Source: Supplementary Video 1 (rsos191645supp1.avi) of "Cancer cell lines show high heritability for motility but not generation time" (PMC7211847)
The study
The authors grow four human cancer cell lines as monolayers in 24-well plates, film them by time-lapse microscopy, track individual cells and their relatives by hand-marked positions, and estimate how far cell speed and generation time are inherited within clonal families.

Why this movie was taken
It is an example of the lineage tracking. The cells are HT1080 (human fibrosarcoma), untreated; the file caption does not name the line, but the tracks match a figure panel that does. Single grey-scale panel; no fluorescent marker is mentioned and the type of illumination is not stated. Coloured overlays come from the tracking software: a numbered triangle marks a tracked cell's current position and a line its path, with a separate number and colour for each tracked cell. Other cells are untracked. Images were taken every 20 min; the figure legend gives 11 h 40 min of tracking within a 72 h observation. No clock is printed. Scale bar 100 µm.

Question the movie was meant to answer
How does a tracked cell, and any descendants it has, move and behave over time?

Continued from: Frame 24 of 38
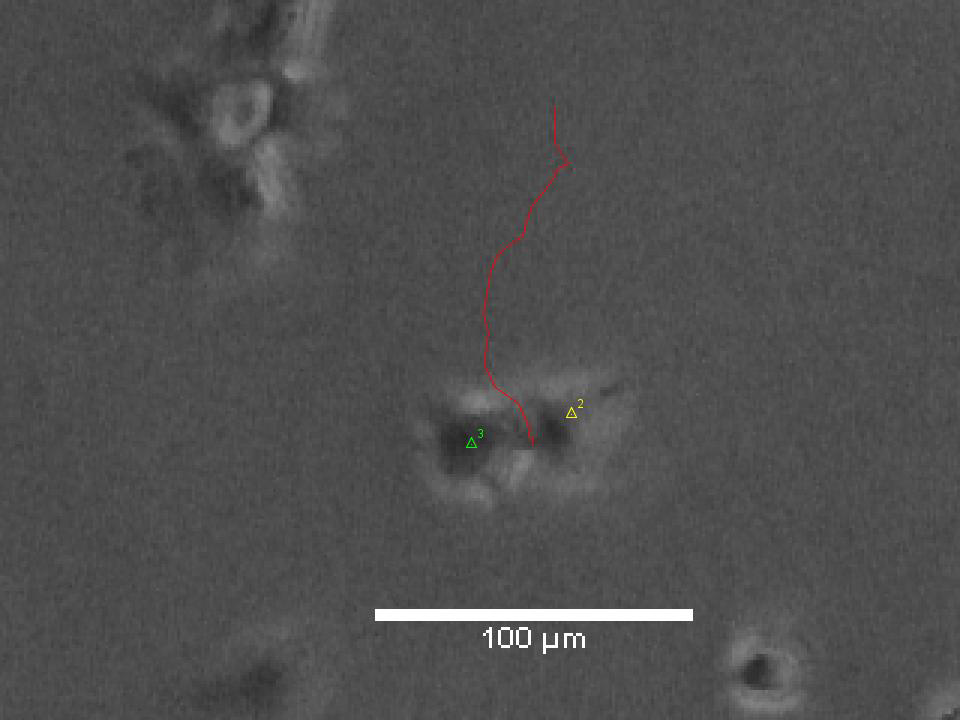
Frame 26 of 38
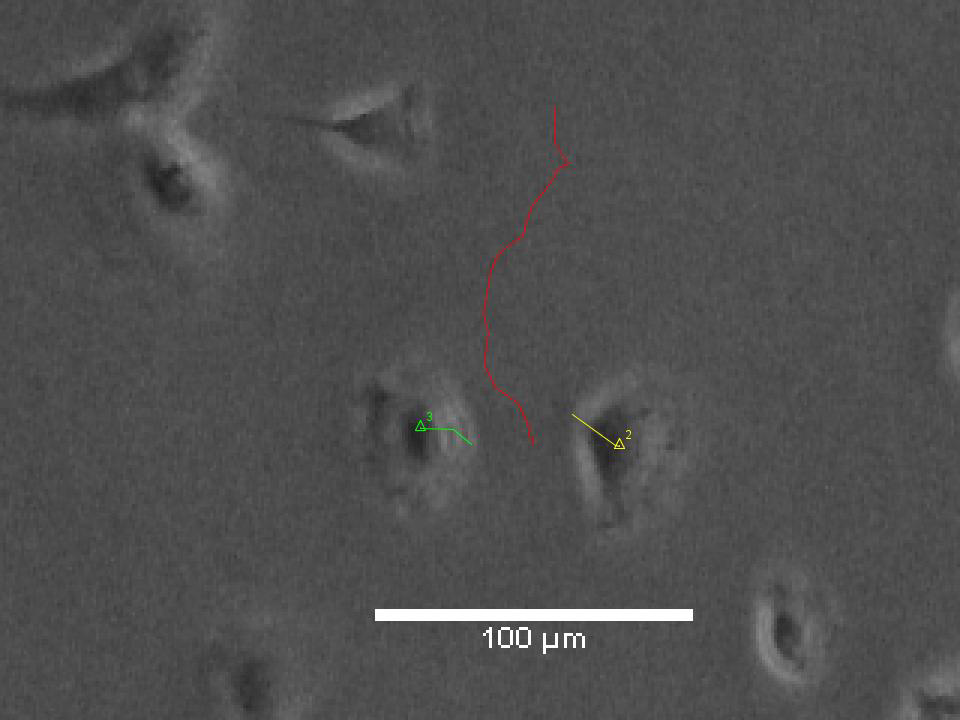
Cells 2 and 3 are completing their separation and crawling apart, each with its lamella facing away from its sister. After 20 min a dark strand of about 20 µm joined them, so the suspected intercellular bridge was real. By 40 min it is gone and a gap of roughly 30 µm lies between them. Probably the outward pull of both daughters stretched the bridge until it broke or ESCRT-III cut it, though the midbody itself cannot be seen.

Each daughter's track ends about 18 µm from its start, but cell 2 makes nearly all its move in the first 20 min and then pauses, while cell 3 moves about 8 and then 10 µm. Similar distances after 40 min do not show inheritance, since both are still driven by the same division.

The irregular cell's place is taken by two elongated bodies in line. One becomes a triangular cell with a fan-shaped front and thin tail. This favours division over death, but neighbours make its parentage uncertain.

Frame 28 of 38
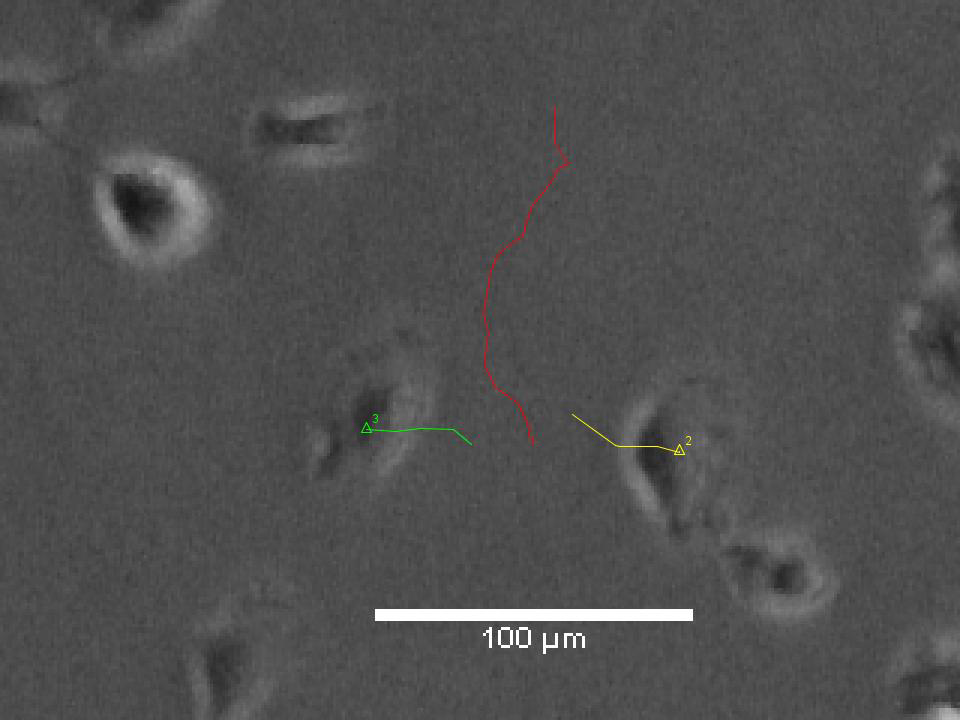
Cells 2 and 3 keep migrating directly away from each other after their bridge has gone, so each daughter is now driving its own movement. Cell 2 resumes after its pause with steps of about 12 and 7 µm, while cell 3 makes steadier ones of about 8 and 9 µm. Both end roughly 35 µm from their starts, after about 0.45 µm/min on average, faster than the mother's early crawling. This similarity fits a shared motile state, but one sister pair just after division cannot show inheritance.

Cell 2 keeps a smooth, curved rear behind its thin lamella, consistent with myosin II retraction. Cell 3 pulls in its broad front and becomes narrower. An untracked cell approaches cell 2 and their margins almost meet, without visible recoil.

The triangular cell reverses, losing its fan and pulling in a thin process on that side, so its polarity was short-lived. The former neighbour, which had met cell 1 earlier, loses most of its lamella and becomes thick with a bright rim in the last 20 min, possibly entering mitosis; ordinary retraction remains possible. It can be followed from before the suspected division beside it, so it is not one of that division's daughters.

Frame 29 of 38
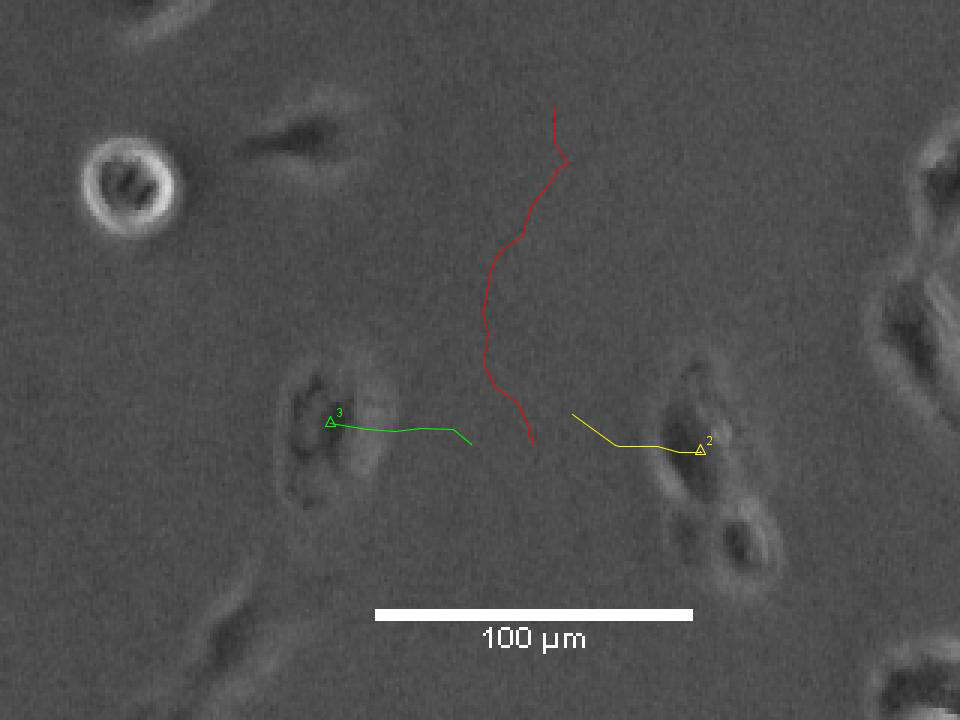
The former neighbour, which met cell 1 earlier, is probably in anaphase. It has become a smooth, bright-rimmed sphere of about 30 µm, and two short parallel dark bars lie inside, about 7 µm apart, as separating chromosome sets would. In other cells, loss of cohesin lets spindle microtubules draw the sisters apart before the cleavage ring closes. Without a DNA marker this is not certain, and no furrow shows. This mitosis is separate from the suspected recent division of the compact cell that had pressed against it, and leaves that reading as likely as before.

Cell 3 rebuilds the broad front it had pulled in: a lamella about 50 µm wide with a dark ruffled ridge ahead of a smooth rear, as its track gains about 12 µm. Probably renewed Rac-driven protrusion widens the front. Cell 2 gains only about 7 µm while the untracked cell closes by some 15 µm and abuts its flank. Neither recoils yet. The sisters' tracks still end similarly far from their starts, roughly 45 µm for cell 3 and 42 µm for cell 2, despite uneven steps.

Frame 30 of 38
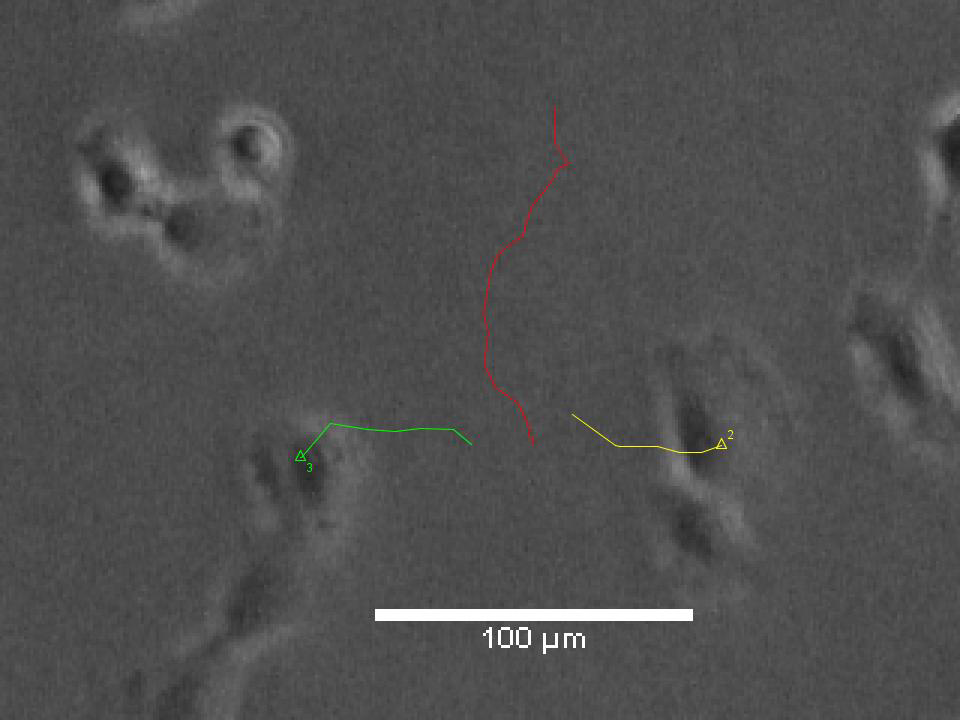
The former neighbour has divided, which confirms the anaphase reading. Two bodies about 26 µm apart replace the sphere, joined by a narrow neck, and they lie along the axis on which the two bars were separating. A small dark spot in the neck may be the midbody. One daughter already spreads a broad thin lamella away from its sister, while the other stays thicker and more compact. The triangular cell appears to have shortened into a rounded body beside them; retraction or early mitotic rounding could explain this.

Cell 3 turns toward its flank, its track gaining about 14 µm as an untracked elongated cell closes in until their margins nearly meet. It narrows again, so its wide front was brief. Cell 2's mark moves about 7 µm onto its lamella while its body barely shifts, so that step is probably overstated. Its lamella widens away from the untracked cell, which slides along its rear flank; this suits contact inhibition, but cell 2 already faced that way.

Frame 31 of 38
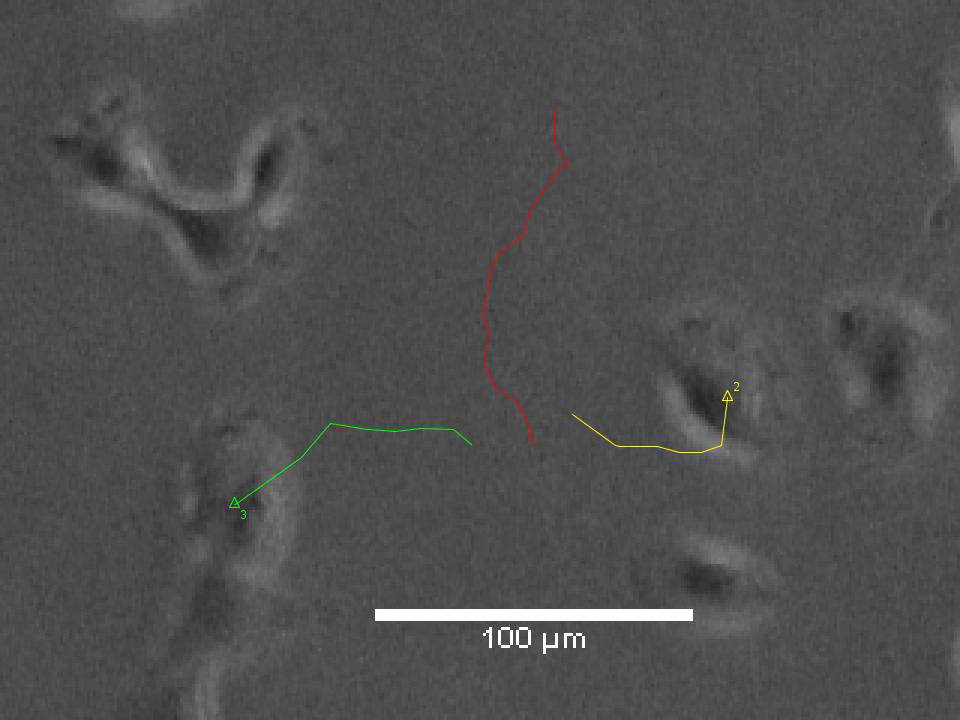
Cell 2 and the untracked cell that had slid along its rear move apart. Cell 2 turns almost a right angle: its mark gains about 15 µm and its body roughly 12 µm. Its smooth rear now faces the other cell and its lamella fans away. The other cell shifts some 16 µm the opposite way, opening a gap of about 25 µm. This is what contact inhibition of locomotion would produce, with touching margins losing Rac activity and being retracted by myosin II, but the movie reports neither. Chance turning is a real alternative, since HT1080 cells colliding with each other were not repelled in one study (PMC6589087).

Cell 3 makes its longest step, about 25 µm, with its rear following, yet overlaps or abuts the elongated cell without recoiling. The sisters now end about 49 and 77 µm from their starts, so their earlier similarity did not last.

The former neighbour's daughters pull to nearly 40 µm apart, still linked by a tapering strand. The formerly triangular cell elongates again beside them, making retraction likelier than mitotic rounding.

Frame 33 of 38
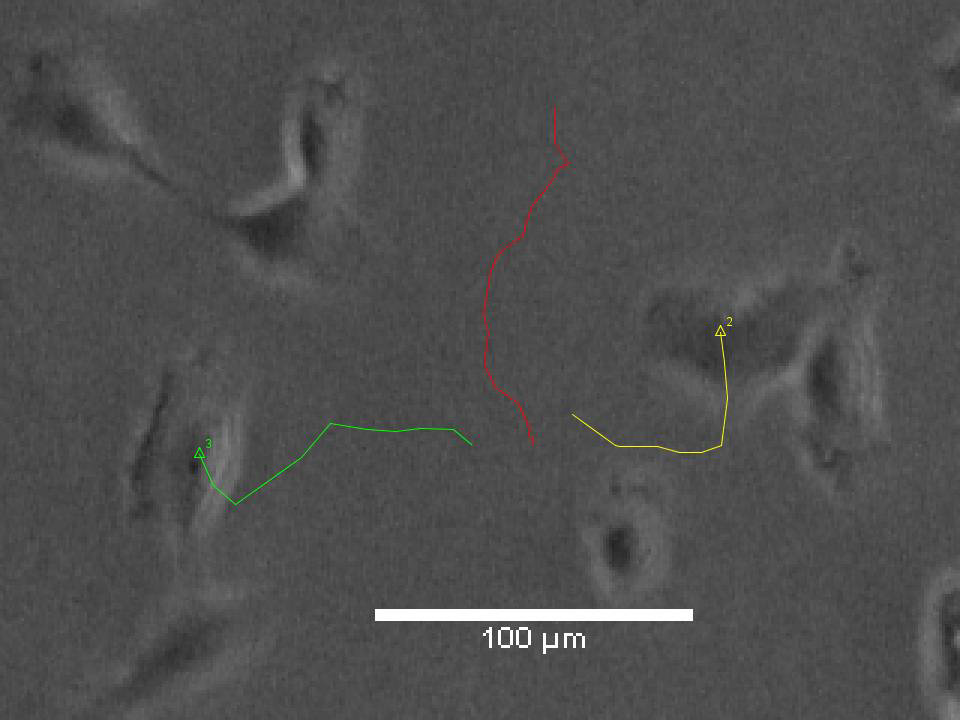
Cell 3 now turns nearly a right angle away from the elongated cell it had overlapped. Its track adds about 9 and then 10 µm, with a long, dark ruffled front and a smooth rear, while the other cell reorients and backs off until only a faint strand seems to bridge the gap. Probably Rac-driven protrusion has been rebuilt at the free edge. The turn could be a late response to contact, but it follows at least 20 min of overlap without recoil, so a spontaneous turn remains open.

Cell 2 holds its new heading, adding about 11 and 10 µm. It stretches sideways as another untracked cell moves some 20 µm toward it and makes contact. Neither recoils yet. Both sisters step similarly and bend the same way, but different contacts and opposite movements by other cells argue against shared drift or an inherited heading.

The former neighbour's daughters are now about 65–70 µm apart, and their strand thins to a thread without visibly breaking, probably an unsevered intercellular bridge outlasting that of cells 2 and 3.

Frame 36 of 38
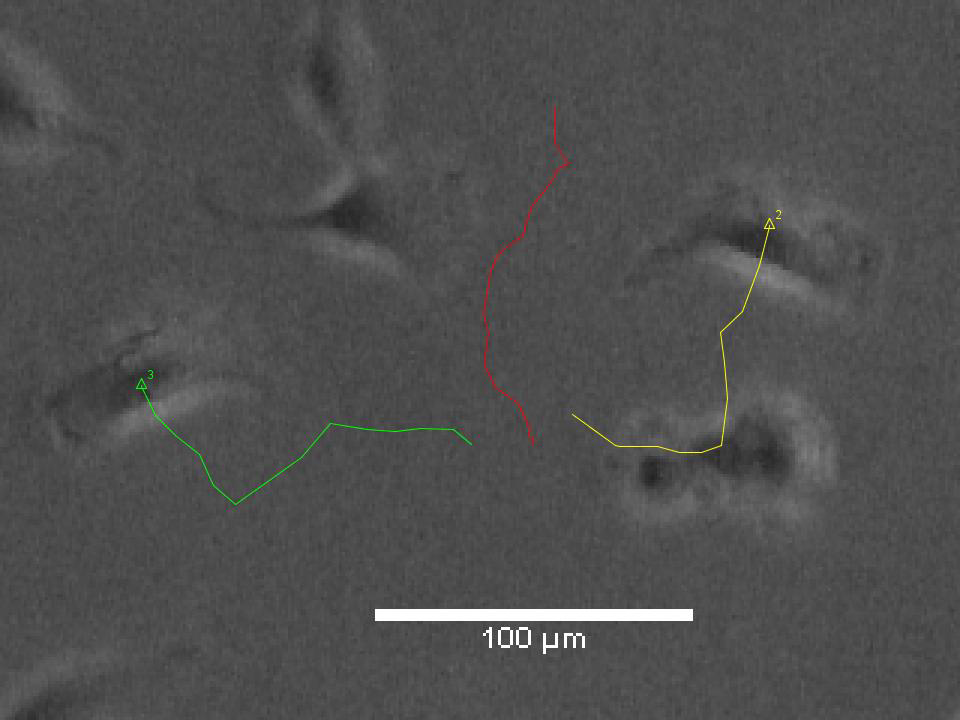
Cell 2 and the neighbour that touched it now part. Within 20 min the neighbour builds its ruffled front on the far side, leaving only one corner touching. By 40 min a gap opens, cell 2's rear has become a smooth band facing it, and cell 2's steps lengthen from about 9 to 15 and 14 µm. Probably myosin II retracts the shared margin while Rac-driven protrusion grows at the free edge. Cell 2 largely keeps the heading it had before, so the two may simply have walked on along different courses; contact inhibition of locomotion is possible but not needed. The neighbour then meets the compact cell behind it, which had briefly rounded and re-extended without dividing.

Cell 3 loses its elongated neighbour and keeps steady 9–10 µm steps, its front swinging round ahead of a smooth rear. The sisters average about 0.6 and 0.5 µm/min, but one pair in differing contacts cannot show inheritance.

The other daughters' thread is broken after 20 min, leaving a gap of about 20 µm between two thin stubs, so their bridge has probably been severed. One daughter keeps its stub as a tail whose tip stays nearly in place while the body moves off.

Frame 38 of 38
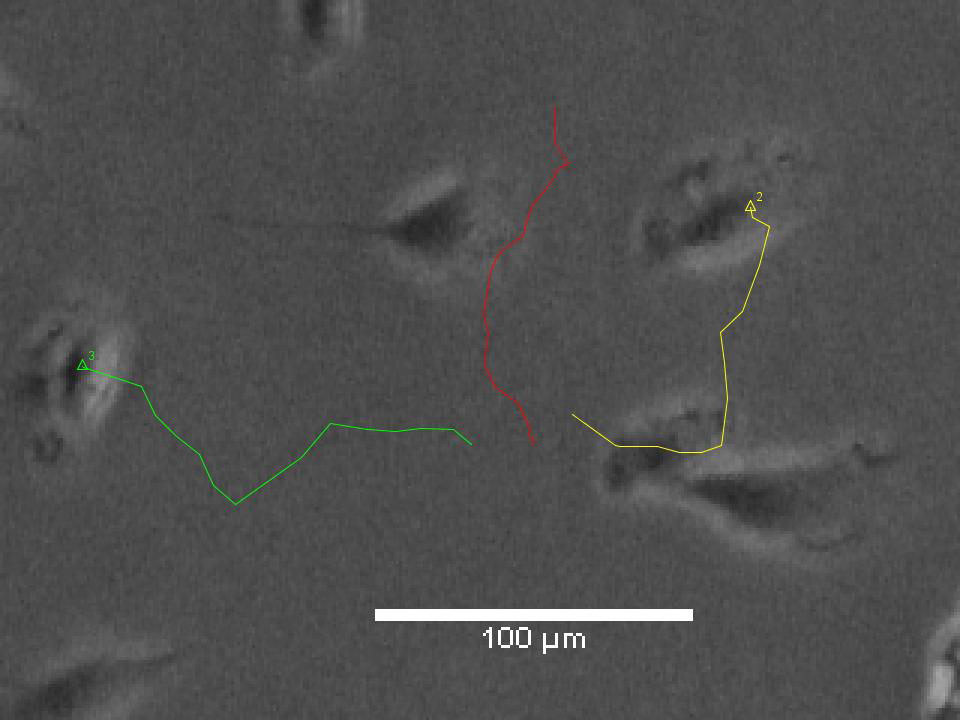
Cells 2 and 3 are still migrating as undivided interphase cells, but cell 2 slows as it turns. Its mark gains only about 6 and then 3–4 µm, while its body swings roughly 15 µm toward one flank and its ruffles spread along the new front, so the mark understates the turn. No cell touches it, so probably Rac-driven protrusion shifted spontaneously: sharp turns here do not require contact. Cell 3 steps about 11 and 9 µm, bends outward and becomes more compact.

Between the sisters, the formerly triangular cell and one of the former neighbour's daughters part. The first backs off; the daughter advances about 25 µm, stretching its tail to some 50 µm. This tail is the stub left by its broken bridge, and its tip has barely moved, so it is probably still held by adhesions. Near cell 2's former path, the compact cell re-extends as a fan away from its neighbour, though they still touch. Contact inhibition of locomotion could explain both.

Over 4 h 40 min the sisters average about 0.5 and 0.55 µm/min, against roughly 0.3 for their mother, whose figure includes rounding. Neither daughter divides, so no complete generation time is recorded, and heritability needs many such families.

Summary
HT1080 cells crawl individually: actin probably extends a ruffled lamella while myosin II draws in a smooth rear. At 20 min per frame the movie spans 12 h 20 min; the legend's 11 h 40 min equals the tracked part, 7 h of mother plus 4 h 40 min of daughters. Cell 1 crawled persistently with gentle turns, covering about 120 µm at 0.3 µm/min. It met its nearest neighbour at about 4 h 40 min and continued. From roughly 6 h 40 min it stopped, withdrew its lamella and became a sphere by 7 h 20 min. By 7 h 40 min it had divided, and both daughters were already flattening. A strand joined cells 2 and 3 at 8 h and was gone by 8 h 20 min. They first moved directly apart, then each turned sharply near untracked cells, cell 2 at about 10 h and cell 3 by 10 h 40 min. Both were still migrating, undivided, at the end. The same neighbour cell 1 had met rounded from about 9 h and had divided by 9 h 40 min. Two other untracked cells probably divided: one at the field edge at about 5 h to 5 h 20 min, and a compact cell that rounded at about 6 h 40 min and was replaced by two elongated bodies by 8 h.

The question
The movie answers this clearly for how cells move and pass through one division, but only partly for a whole lineage. Frames 1–20 show cell 1 crawling, frames 21–23 its arrest and rounding, and frame 24 two daughters. Frames 24–38 show the sisters separating and migrating at about 0.5 and 0.55 µm/min, with uneven steps and sharp turns, ending roughly 85 and 125 µm from their starts. Cell 1's birth and the daughters' divisions lie outside the movie, so it gives no complete generation time. Similar average speeds in one sister pair, sharing age and surroundings, cannot show inheritance. Hand-placed marks add error to individual steps.

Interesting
1. Cells often turned or parted after contact, usually late (frames 15–18, 30–31, 31–33, 33–36). Contact inhibition of locomotion could do this and make sister paths differ, but I am not confident. No cell recoiled promptly, cell 1 kept its course, and cell 2 also turned sharply with no cell touching it (frames 36–38). In other work HT1080 cells were repelled by epithelial cells, yet kept moving forward after meeting each other (PMC6589087). Compare turning after contact with matched isolated periods, and image a Rac biosensor.

2. Both daughters moved faster than their mother. Her rounding does not explain this: she averaged about 0.3 µm/min before it. Speed may depend on cell-cycle stage, which would make sisters of equal age resemble each other without inheritance. In 3D collagen, HT1080 cells in G1 migrate faster than those in S/G2 (PMC6627020), though there the gap is smaller. Confidence is low with one family. Align many tracks by division time, using a FUCCI cell-cycle reporter.

3. The strand between cells 2 and 3 disappeared within about 40 min of their first appearance, while that of the neighbour's daughters lasted at least an hour, until the bodies were roughly 65–70 µm apart (frames 30–33), and one broken stub persisted as a tail. In HeLa cells, pulling on the bridge delays abscission (PMC9730121). Here the pair that separated faster lost its strand sooner, which fits mechanical breakage better than tension-delayed cutting. Confidence is low with two pairs, since thin strands may escape detection. Image tubulin and ESCRT-III while measuring traction.

